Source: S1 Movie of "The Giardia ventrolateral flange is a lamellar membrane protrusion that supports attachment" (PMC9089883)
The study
Giardia trophozoites, the stage that colonises the intestine, have a ventrolateral flange, a thin, flexible sheet of membrane around the ventrolateral edge of the cell. The authors study Flangin, a protein with putative actin-binding domains, and ask how the flange is formed and what it does.

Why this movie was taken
It is part of the basic description of Flangin and the flange over the cell cycle. Living trophozoites carry Flangin tagged with mNeonGreen (Flangin-mNG); no knockdown or truncated protein is described for this movie. Two panels show the same field: left, transmitted light (apparently DIC); right, fluorescence in grey, taken to be Flangin-mNG (brighter means more signal). According to the methods, live cells were kept under soft agarose at 37 °C in low oxygen, and mitotic cells were enriched with albendazole, washed out before imaging. The printed clock runs from -00:25 to 11:15, apparently min:s; what time zero marks is not stated. No scale is given.

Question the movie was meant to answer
Do the flange and the distribution of Flangin change during mitosis and cytokinesis, and if so how, where and when?

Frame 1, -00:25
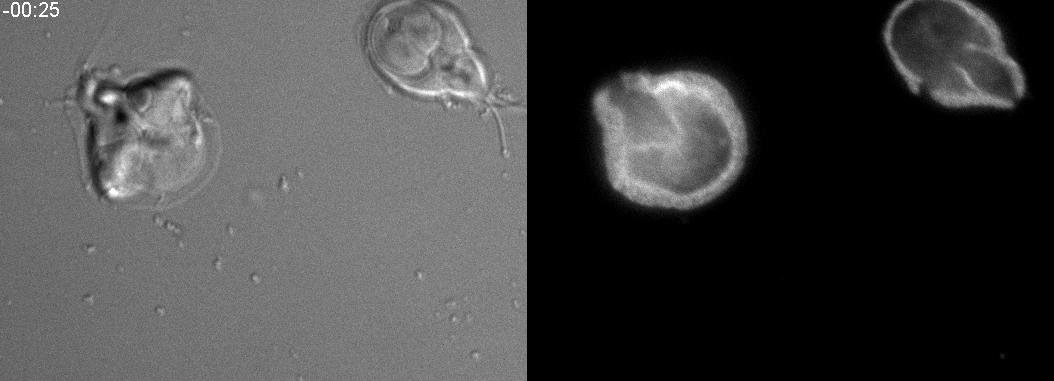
Giardia trophozoites are binucleate, pear-shaped cells that swim with eight flagella and attach by a ventral microtubule disc; the flange extends from the cell's ventrolateral edge as a thin membrane sheet. Flangin-mNG marks this sheet, and Flangin's putative actin-binding domains suggest that it links the flange to actin. From other work, Giardia lacks myosin and a contractile ring; dividing cells dismantle the parental disc, build two daughter discs and use flagella to help separate. Each daughter therefore needs a flange, and the movie asks when and where Flangin is redistributed.

The neighbouring trophozoite serves as an interphase reference, with a round disc, tapered tail, trailing flagella and Flangin confined to a narrow rim plus lines behind the disc. The other cell is rounded and has lost the pear outline, and its Flangin band is much broader, matching a transparent skirt around the thicker body in transmitted light. The band is interrupted near a raised, flagella-bearing corner, and two fainter Flangin lines converge inside the cell, perhaps where new flange edges or the division plane will form. This cell is probably in mitosis or approaching cytokinesis, with an already expanded flange, but unlabelled nuclei leave its exact stage unproven. No furrow is clear yet.

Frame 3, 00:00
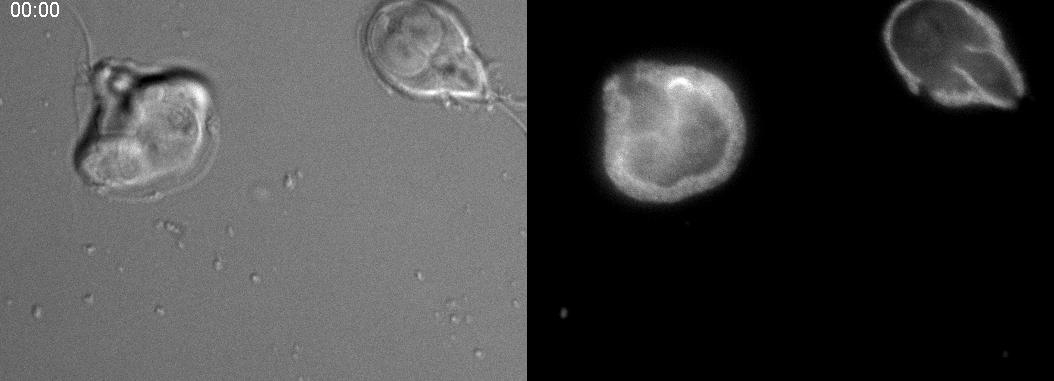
The dividing trophozoite is probably starting cytokinesis, as its body now bulges into two lobes, each holding a rounded structure that could be a daughter disc or a nucleus. On the side opposite the flagella-bearing corner, the Flangin band, convex before, has flattened, and its inner edge now pushes inward between the lobes. This could be the first trace of a furrow, though a change in cell posture could also produce it over 25 s.

The expanded flange has not been dismantled: Flangin still forms a broad band around both lobes, interrupted only near the flagellar corner. The existing sheet therefore seems to bend with the membrane, perhaps as a reserve to be shared by the daughters. A Flangin-rich arc on the inner edge of the band persists, possibly a local accumulation or a fold. The two internal lines have blurred while the interphase neighbour stays sharp, so the dividing cell has probably tilted or lifted; Flangin loss there cannot be inferred.

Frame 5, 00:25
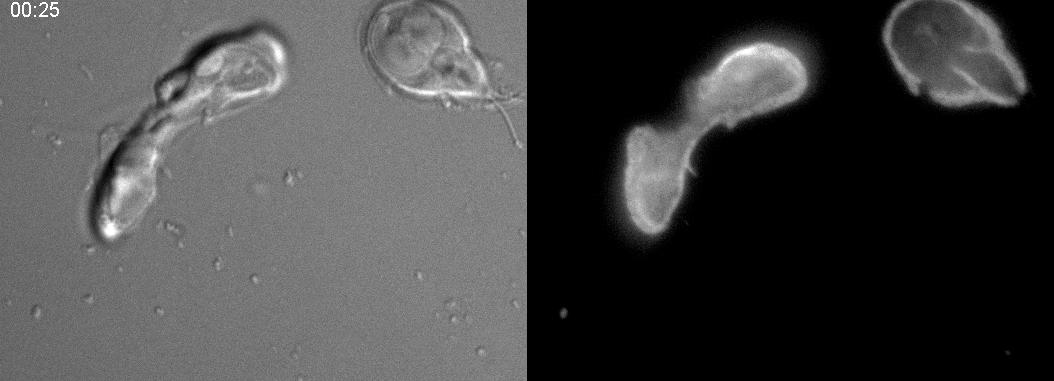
The trophozoite is now well into cytokinesis: within 25 s its two lobes have pulled apart into elongated daughters joined by a narrower bridge. This confirms the furrow suspected earlier and makes a mere posture change unlikely. Such speed fits the known myosin-independent division, in which flagella help drive the daughters apart, although flagellar force is not resolved here.

Flangin stays at the margins and is partitioned between the daughters: each inherits a stretch of the parental flange around its outer end, the upper one with the bright arc. No Flangin ring appears across the bridge. Instead a thin Flangin line follows its concave edge, with a small spur and a ruffle that may be stretched or folded flange.

The band is narrower than before, especially along the bridge, so the expanded sheet probably unfolded to supply membrane for the growing surface; tilting of the daughters could also narrow it. Signal still runs through the bridge, so abscission has not happened.

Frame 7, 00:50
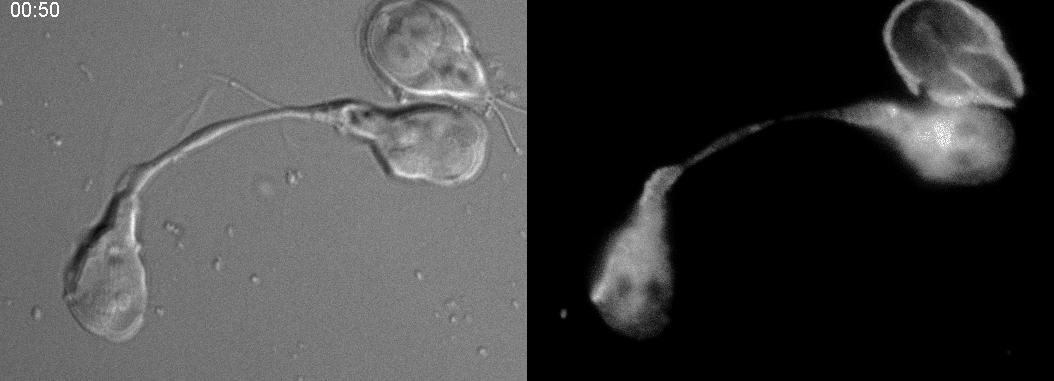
The daughters have driven apart in opposite directions, drawing the short bridge into a thin tether several times longer within 25 s. They probably swim with their flagella, since their broad ends face outward and their tapered rears stay joined. Cytokinesis is therefore nearly complete, but the tether is continuous in transmitted light, so abscission is still pending.

The parental flange has largely gone: Flangin no longer outlines either daughter but spreads across its body, while the interphase neighbour keeps a crisp rim. This strengthens the idea that the expanded sheet is a membrane reserve, drawn into the daughters' surface and tether as they stretch. Two dark spots in the lower daughter are probably its two nuclei excluding Flangin, which suggests some has entered the cytoplasm; tilt or defocus could still exaggerate rim loss. One bright spot on that daughter's edge may be a flange remnant. Flangin in the tether is faint and patchy, with no accumulation at a cut site, which argues against a Flangin-based constriction ring.

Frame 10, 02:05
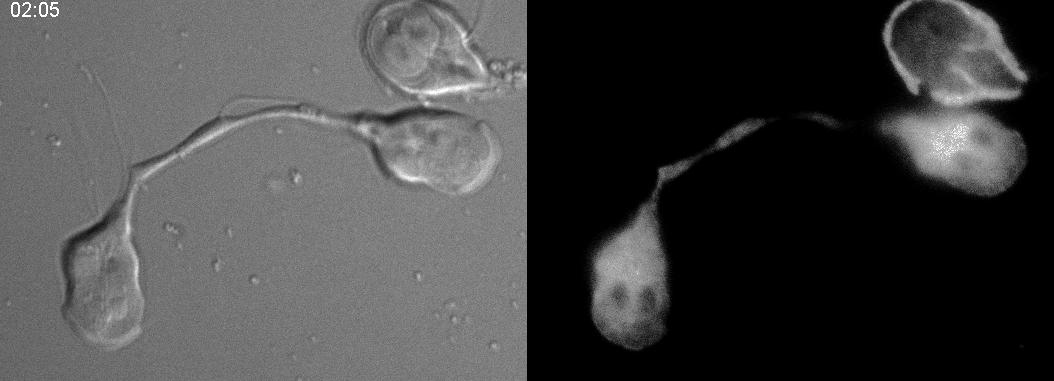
Separation has slowed: after the rapid burst, the distance between the daughters' fronts grows by less than a tenth in 75 s, and cytokinesis now seems to be thinning the tether. Flagella near the lower daughter's neck change position, so they probably still beat.

Cytoplasm apparently drains from the neck into the upper daughter, whose Flangin-filled taper shortens abruptly by about 01:40. In the tether, Flangin gathers into a few swellings separated by nearly empty stretches, probably pockets of cytoplasm or folded membrane. Transmitted light still shows a continuous thread, so the Flangin gap beside the upper daughter is not abscission.

The lower daughter keeps two sharp dark nuclei within a diffuse signal, and the upper shows one clear and one fainter, strengthening the case that much Flangin is cytoplasmic. The lower daughter's bright edge spot has gone, so that possible flange remnant was short-lived. A thick lip borders each broad front end, as it already did at 00:50. It is probably the front edge of the body or new disc rather than a regrown flange, because no separate sheet is clear beyond it. By 02:05 a very faint Flangin edge marks the upper daughter's front and barely the lower's; this may be a flange beginning to re-form, but improving focus could look similar.

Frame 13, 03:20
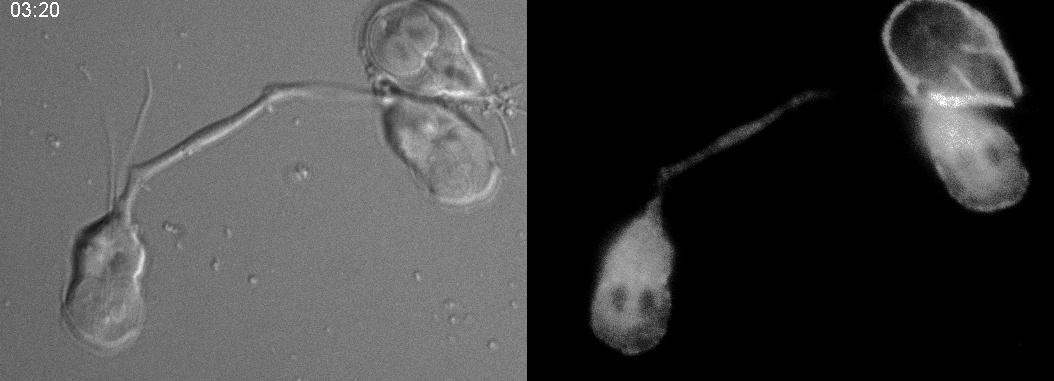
Both daughters now begin regrowing a flange while still joined. Beyond the front lip present since separation, a thin transparent sheet emerges, faintly around the lower daughter's front by 02:30–02:55 and around the upper's by 03:20. In the lower daughter it is already about as wide as the interphase neighbour's Flangin rim. Such rapid extension suggests that membrane is ready to be redeployed, though its source is not shown.

Flangin at the upper daughter's front sharpens from a very faint edge into a thin, slightly uneven margin by 03:20, probably fed from the abundant diffuse Flangin, although the daughter's turning could also bring its edge into focus. The lower daughter's Flangin reaches the outer edge of its sheet but is hardly enriched there, so flange membrane appears before strong Flangin accumulation. Its new disc also gains a clear rounded outline from about 02:30.

The upper daughter, which reached the interphase neighbour during the burst, pivots against it, its tapered rear rounding up. Brighter Flangin at their contact is probably overlapping signal rather than recruitment.

In the tether, the separate swellings even out into one long spindle, as expected if they were mobile cytoplasm rather than fixed flange folds. The segment beside the upper daughter becomes thinner and nearly Flangin-free, yet a thread remains visible, so abscission is not shown.

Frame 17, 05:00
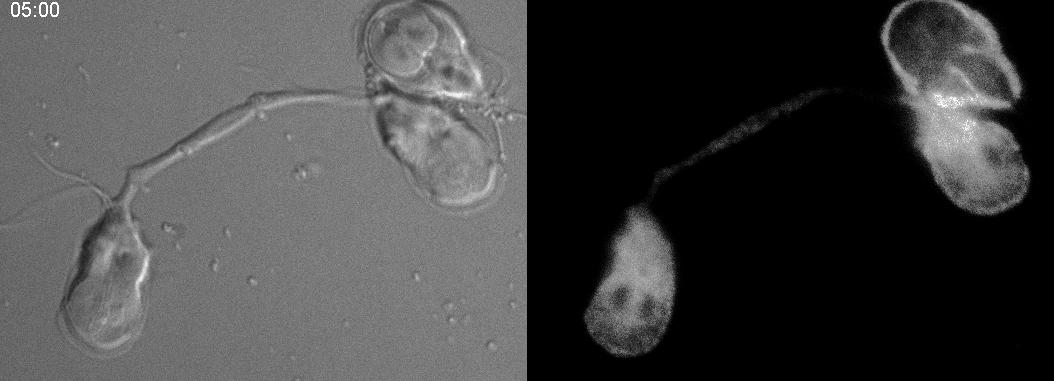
The daughters have stopped moving apart and are reorganising while still tethered. Their flagella remain active: those at the lower daughter's rear swing from alongside the tether to the opposite side between 04:10 and 05:00. Because this adds almost no separation, beating alone is not currently lengthening the tether.

In both daughters the regrown flange is now a distinct transparent sheet around the front and onto the flanks, about as wide as the neighbour's rim. In the upper daughter, the Flangin margin persists and can be followed along one flank, now roughly 30% brighter than the darkening zone just inside it. This weakly repeats the neighbour's bright rim and dim disc region and favours gradual flange rebuilding over a passing focus effect. A brighter Flangin spot also appears on its rear flank facing the neighbour by 05:00, though overlap could contribute. The rear body still holds abundant diffuse Flangin, a plausible supply. The lower daughter has a comparable sheet, but its Flangin rim barely exceeds the zone inside, so Flangin enrichment, not membrane extension, lags.

The lower daughter's Flangin-filled neck shortens and rounds off, probably as cytoplasm withdraws into the body. Tether Flangin fades relative to the cell bodies and spreads, with a faint trace reappearing beside the upper daughter; the thread remains continuous, so abscission is still pending.

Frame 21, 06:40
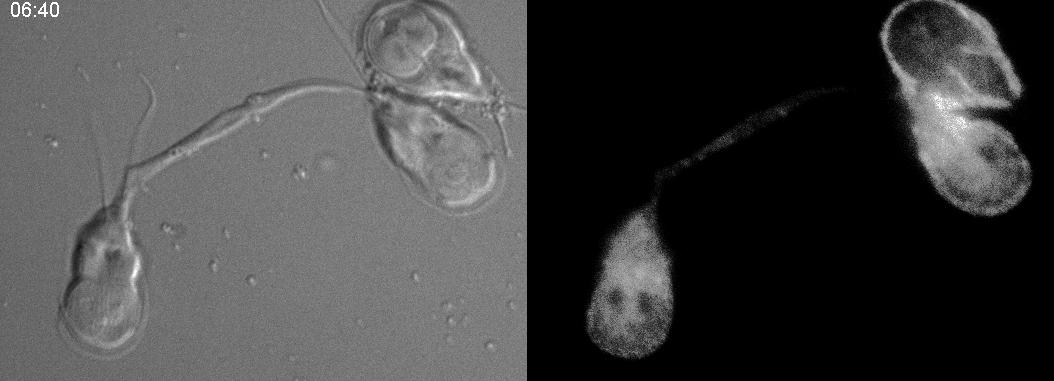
Both daughters keep their regrown flanges without separating further. Around the lower daughter, the transparent sheet is now slightly wider than at 05:00 and borders both front and flanks, enclosing the rounded disc outline that has been visible since about 02:30. The new disc is probably close to the substrate, although attachment itself is not measured. Flangin reaches the sheet's outer edge but forms only a weak ridge, so this daughter has flange membrane without strong Flangin enrichment.

In the upper daughter, the Flangin margin stays continuous around the front and one flank, with a dimmer zone inside it, still far weaker than the neighbour's rim. A bright Flangin patch on its rear flank facing the neighbour is distinct by 06:15 and persists at 06:40. It lies on the daughter's own edge, beside a dark gap, so it is probably Flangin gathering in her flange rather than overlap alone.

Flagella at the lower daughter's rear keep changing position alongside the tether, yet the daughters barely move apart. Flangin-filled cytoplasm again tapers into that daughter's neck, so the earlier rounding was not lasting withdrawal. The faint Flangin beside the upper daughter disappears by 06:15, probably through local thinning, but the transmitted-light thread still reaches the contact region, so abscission remains unproven.

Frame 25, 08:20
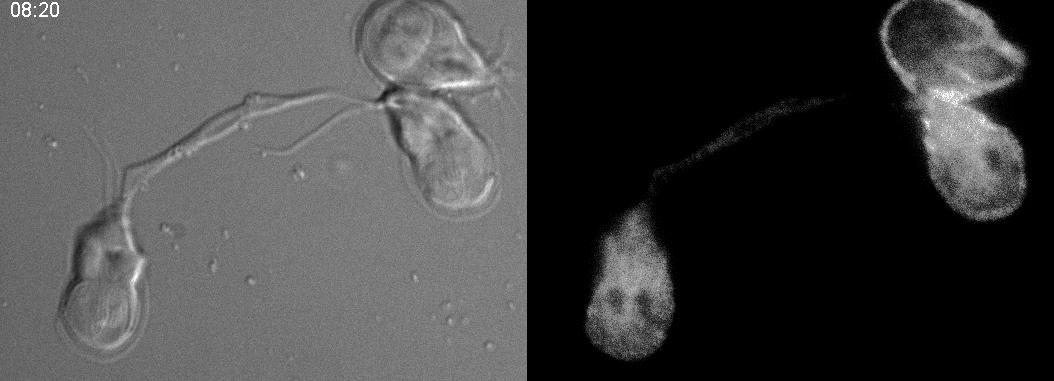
The daughters stay tethered and reorganise slowly, with little further separation. The upper daughter pivots against the interphase neighbour and opens a wider gap between their flanks. Its flange sheet and thin Flangin margin survive this change of posture, which favours a real flange. The Flangin patch on its neighbour-facing rear flank persists, and by 07:55–08:20 a few brighter spots also dot the opposite rear flank. Flangin may thus be concentrating unevenly along the new flange, though membrane folds or tilt could look similar.

The lower daughter's transparent flange has grown about a third wider than at 03:20, so its membrane does not lag. Its Flangin remains mostly diffuse, with only a faint spot hinted on one rear flank from about 07:05.

The neighbour repeatedly bends and straightens its tail, and its Flangin-bearing edges bend with it, showing that a mature flange is flexible yet stays in place. This flexing and flagella sweeping out from the contact region could jostle the upper daughter.

Tether Flangin, after its earlier fading relative to the cell bodies, has nearly levelled off; absolute loss or bleaching cannot be judged because display brightness is equalised between frames. A faint stub recurs at the upper daughter's end, while the transmitted-light thread still seems to reach it, although a flagellum crossing nearby confuses the view. Abscission is still not shown.

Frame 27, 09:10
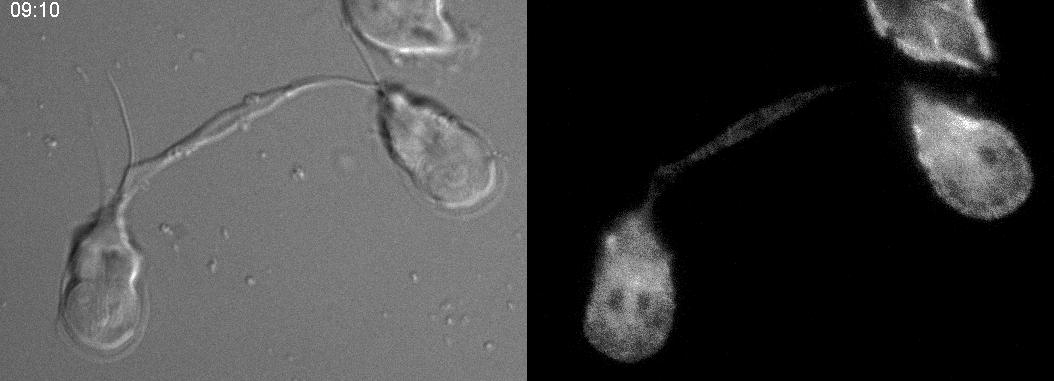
The interphase neighbour swims away between 08:45 and 09:10, leaving the upper daughter free but still tethered. With contact gone, the bright Flangin zone on the neighbour's side vanishes, as expected for overlap. The patch on the daughter's own rear flank remains as a short, bright streak, so Flangin had really gathered there. The daughter's exposed rear now tapers to a point, and the transmitted-light thread joins it without the earlier confusion, so abscission has not occurred, although Flangin is almost absent there.

Flangin spots persist along the opposite rear flank through the turn, favouring local accumulation in the flange over a passing fold. The front Flangin margin looks less distinct, but the transparent sheet still borders the front at full width, so the flange itself has not been lost; tilt or display rescaling may weaken the edge. The lower daughter's hinted rear-flank spot becomes clear by 08:45 and stronger at 09:10. Flange Flangin may thus be starting to gather there in patches, while most remains diffuse.

The tether's Flangin spindle looks brighter again, but dim signal is raised across the display as the neighbour leaves the field, so this does not show Flangin returning to the tether.

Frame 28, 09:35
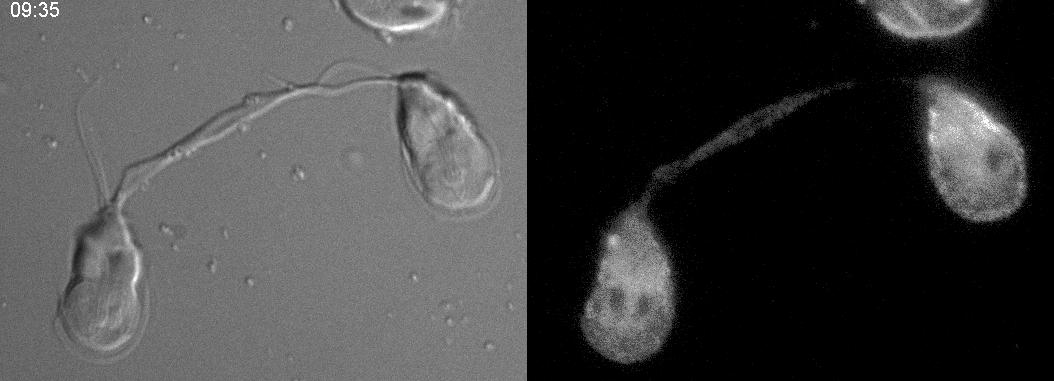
The freed upper daughter pivots on the spot rather than swimming off: its tapered rear swings outward while its broad front hardly moves, possibly because the front is lightly held by its new disc. The tether follows the swinging rear and still reaches it in transmitted light, so abscission has not happened, while the distance between the daughters' fronts is essentially unchanged. Its rear flagella now trail alongside the tether, and the lower daughter's have shifted too, so beating probably contributes to the turn.

Both daughters keep the transparent flange around their fronts. Flangin borders the upper daughter's flank slightly more distinctly than at 09:10. The bright streak on one rear flank persists and looks longer and narrower along the margin, with two spots on the opposite flank. Flangin accumulation spreading along the edge is plausible, though rotation could also extend the streak.

The lower daughter's single Flangin spot also persists, beside otherwise diffuse signal, so its Flangin enrichment still lags although its flange membrane does not. The tether shows no change that can be separated from the display brightening.

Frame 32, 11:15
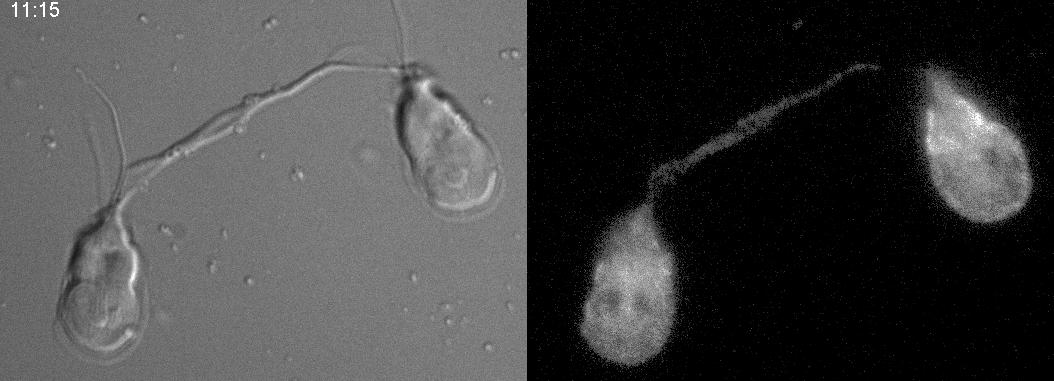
Cytokinesis remains unfinished while both daughters keep their regrown flanges, transparent sheets that no longer widen appreciably. In the upper daughter, Flangin stays concentrated along both rear flanks even as the rear bunches up around 10:00–10:25 and then draws out to a point by 11:15. On one flank, separate spots give way to a nearly continuous line, while the opposite streak persists. This favours patches joining along the flange edge, although tilt could align them. Its front Flangin margin is still weak, and much Flangin remains diffuse.

The lower daughter's rear spot fades by 10:25, after its flagella swing across and the body bends at 10:00, while a fainter spot shows on the opposite rear flank from 10:25 to 11:15. Rotation may simply change which flank is in focus, so lasting assembly is unproven. Its front also keeps a wide sheet without a strong Flangin edge.

Both daughters' flagella sweep to new positions without much separation. Visible Flangin extends slightly farther along the tether toward the upper daughter but stops short of it by 11:15; rising display brightness could contribute. The transmitted-light thread still spans that gap, so the movie ends before demonstrable abscission or full recovery of the Flangin rim.

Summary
Giardia divides without myosin or a contractile ring, and flagella help pull the daughters apart (PMC6881465). At -00:25 the rounded trophozoite, probably entering cytokinesis, carries a Flangin-marked flange roughly one and a half to two times as wide as the interphase neighbour's. A furrow is suspected at 00:00. By 00:25 each daughter inherits a stretch of flange, and by 00:50 they have driven apart, joined by a long tether. The flange largely disappears during this burst, as if its sheet unfolded to supply surface membrane, and Flangin becomes diffuse around dark nuclei.

Separation then nearly stops. Between about 02:30 and 03:45 both daughters extend a new transparent flange beyond the front lip, soon as wide as the neighbour's Flangin rim. A weak Flangin margin returns in the upper daughter from about 03:20, with patches along its rear flanks from about 05:00–08:20 that partly join by 11:15. The lower daughter has a comparable sheet but little Flangin enrichment. The neighbour flexes with an intact flange until it swims away around 09:10. At 11:15 the tether still appears continuous, so abscission is not shown.

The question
Partly answered. The flange and Flangin clearly change during cytokinesis: a broad band (-00:25, 00:00) is divided between the daughters (00:25), then lost from most of their edges as Flangin becomes diffuse (00:50). No Flangin ring or build-up at a cut site appears. Flange membrane returns in both daughters within about three minutes, then widens only slowly (03:20–08:20), while Flangin edges return more slowly and unequally.

Changes during mitosis are less clear. The cell starts with an expanded flange, so its growth is not seen, only inferred from the neighbour, and nuclei are unlabelled. Display brightness is equalised between frames, so patterns within a frame are informative but total Flangin and bleaching are not. Tilt affects edge brightness, and the movie ends before the Flangin rim fully recovers. A membrane-reserve role is consistent with the timing, but untested.

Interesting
1. Flange loss coincides with the 00:00–00:50 burst of elongation, suggesting a ready supply of membrane. The timing is clear; the cause is not. Test: image a membrane dye in 3D, measuring flange and body area, and ask whether Flangin-depleted cells stall or tear.

2. The furrowing burst runs at the pace of two divisions in the same paper's transmitted-light movies, but those separate within about 50 s of starting, whereas this tether lasts over ten minutes. Persistence is clear; its cause is not. Fluorescence light exposure, contact with the neighbour or drug treatment could all delay cutting, so it should not be taken as normal timing. The recurrent Flangin-poor stretch beside the upper daughter as a cut site is only a guess. The tether's late brightening is display rescaling as the neighbour leaves, not evidence for returning Flangin. Test: compare abscission times with and without fluorescence excitation, using membrane and tubulin markers.

3. Both daughters regrow a flange sheet of similar width, but their Flangin edges recover unequally, so membrane may extend before Flangin concentrates there. Moderate confidence in the sheets, low in the Flangin difference, from one tilting pair. Test: image many pairs with membrane and disc markers, using photoconvertible Flangin to distinguish recycled from new protein.

